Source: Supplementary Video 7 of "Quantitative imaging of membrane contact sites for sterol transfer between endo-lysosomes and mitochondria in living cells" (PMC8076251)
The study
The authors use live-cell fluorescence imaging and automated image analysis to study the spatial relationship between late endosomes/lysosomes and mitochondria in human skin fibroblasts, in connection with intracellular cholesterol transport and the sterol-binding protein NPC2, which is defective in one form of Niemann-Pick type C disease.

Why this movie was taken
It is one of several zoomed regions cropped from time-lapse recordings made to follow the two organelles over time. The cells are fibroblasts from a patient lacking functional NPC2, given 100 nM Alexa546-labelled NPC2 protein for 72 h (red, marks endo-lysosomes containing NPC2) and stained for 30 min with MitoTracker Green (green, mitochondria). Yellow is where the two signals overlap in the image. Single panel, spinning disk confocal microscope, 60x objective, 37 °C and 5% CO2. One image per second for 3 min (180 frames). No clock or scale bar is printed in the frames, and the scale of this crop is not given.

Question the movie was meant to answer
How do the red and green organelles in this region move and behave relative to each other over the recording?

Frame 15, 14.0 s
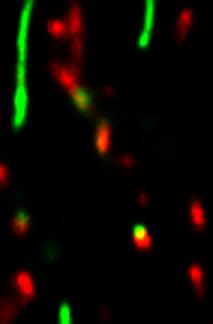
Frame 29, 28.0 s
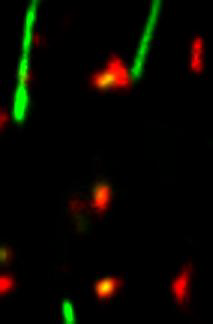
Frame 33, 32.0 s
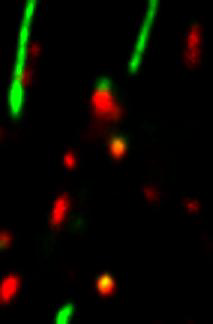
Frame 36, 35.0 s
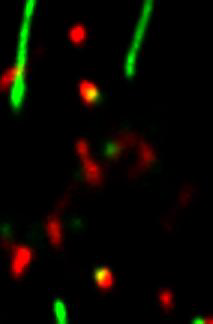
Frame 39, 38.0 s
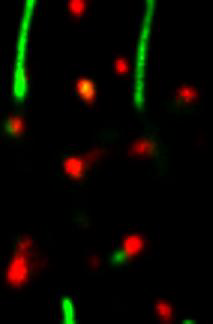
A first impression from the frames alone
A compact MitoTracker-bearing body travels with one NPC2-filled endo-lysosome through many runs, pauses and reversals. Seen: both labels part and regain overlap repeatedly over about 40 s, through turns and at least one reversal, and end near each other after long runs. Established: endo-lysosomes move by motors on microtubules, and other organelles can hitchhike on them. Inference: chance co-travel is unlikely, so the endo-lysosome either tows a small mitochondrion or carries mitochondrial material or dye inside it. Towing would mean that these lysosomes help distribute small mitochondria in NPC2-treated patient cells, which the background does not describe.

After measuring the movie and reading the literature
Green spot and lysosome: partings look mistimed
A green mitochondrial-dye spot travels with one red lysosome for about 50 seconds, and in 6 of their 9 clear partings the green lies where the lysosome had just been, as if the two colours were photographed a fraction of a second apart, so towing of a separate small mitochondrion is not shown.

What decides the matter could not be tested here: the acquisition order and delay are not given, there is no simultaneous or unstained control, and nothing identifies the green material. Cause and content below are inferred.

What is seen: one compact MitoTracker-positive spot and one NPC2-filled endo-lysosome keep together from frame 1 to about frame 48-51 through runs, pauses and reversals. Their steps correlate far above shifted controls (0.56 against at most 0.21). The reader was right about this. The final approach to the right mitochondrion is uncertain, because red jumps and merges with another cluster.

The partings tell more than the co-travel. Of 9 clear ones, 6 place green on the straight path that red has just travelled and none on the path it is about to take; random directions would give about 0.5. Offset follows the preceding red step and not the next, here, in other pairs of this movie and in Video 8. That is what green-then-red exposure would give for a body moving up to 2 µm/s. Separations reach 1.5 µm and close within a second, awkward for a short tether.

Several results limit this. Three of 9 partings do not fit, two of them with little net red motion. Among other pairs in Video 7, 13 of 26 fit and 13 do not; in Video 8 only 10 of 78 fit the preceding path alone, against 2 for the next, and 65 fit neither. A dragged cargo also lies behind its carrier, and a delay model beats a fixed tether only modestly. I therefore keep the delay claim for this pair and do not extend it to the paper's pooled contact statistics.

Whether the green is inside the lysosome is less certain. Green on isolated red bodies fades almost completely in three minutes while tubules keep about 60%, which suggests a different state from ordinary mitochondria, but bodies leaving the field or clipped display may contribute. Resting offsets of about 0.2 µm leave room for an attached tiny mitochondrion. Lysosomal dye, mitophagic remnants and autofluorescence are not distinguished.

The source paper already shows this pair in Fig. 7C as kiss-and-run, reports correlated movement for Video 8, and appears to map the region in Fig. S8E. Figs 8-10 show no delay check. Non-simultaneous imaging is a known hazard (PMC3984138). The co-travel is therefore not new; towing is possible but unproven.

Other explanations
(a) Endo-lysosome towing a separate small mitochondrion or mitochondria-derived vesicle, about 30%. For: co-travel; authors' reading; backward bias; resting offset 0.2 µm; 3 of 9 partings unexplained by delay. Against: separations to 1.5 µm that close within a second; in frames 12, 16 and 26 green sits at red's previous position after red moved 0.9-1.4 µm; in frames such as 16 red is streaked while green is compact. A towed body imaged with a delay would look the same as a single body, so the delay does not itself exclude towing on a short tether.
(b) Real kiss-and-run, about 15% for at least some partings (17, 19 and 43 are the candidates). Against: 0 of 9 on the next path, 6 of 9 on the preceding one.
(c) Chance co-travel, <2%: r = 0.56 versus shifted maximum 0.21.
(d) Alexa546 bleed-through, about 3%: typical isolated red bodies have almost no green (median maximum 13-15 when the 90th percentile is 223-251).
(e) Identity swap: <5% for frames 1-48, about 50% at frames 52-53.
(f) What is the green? Lysosomal dye, mitophagic remnant or autofluorescence: not separable here.

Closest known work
Nearest: PMC8076251 (source, opened): same pair and co-movement, called kiss-and-run with separate mitochondrial vesicles. Left as new: only the measured backward bias and its reading as exposure delay.
PMC3984138 (passages opened): non-simultaneous two-channel imaging of moving vesicles makes colocalisation ambiguous; same hazard, integrin/EGF vesicles, so the artefact class is known.
PMC13030966 (passages opened): MitoTracker signal, including Green, can appear without mitochondria; astrocyte to neuron transfer, not NPC lysosomes.
PMC8833886 (passages opened): impaired mitophagy and lysosomal transport in NPC1/NPC2 neural cells; plausibility only.
Not opened (search results only): PMC7265236, PMC10916030 (mitochondria-derived vesicles to endosomes/lysosomes), PMC6890474 (RNA granules on lysosomes), PMC11318672 (mitochondria hitchhiking on ER), PMC7985376 (mitochondria-lysosome contacts).

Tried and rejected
Chance co-travel: rejected. Bleed-through: unlikely. Repeated frames: rejected. Resting offset as proof of a single body: rejected, about 0.2 µm and registration unknown. Delay versus fixed tether by residuals: only a small advantage, not decisive. Generalising the delay to most partings in Video 8: dropped, 65 of 78 fit neither path. Claim that the paper's contact durations and speeds are affected: dropped as untested. Pixel cross-correlation is consistent with a fraction-of-a-frame lag (0.227 at -1, 0.238 at 0, 0.158 at +1) but dominated by slow objects.

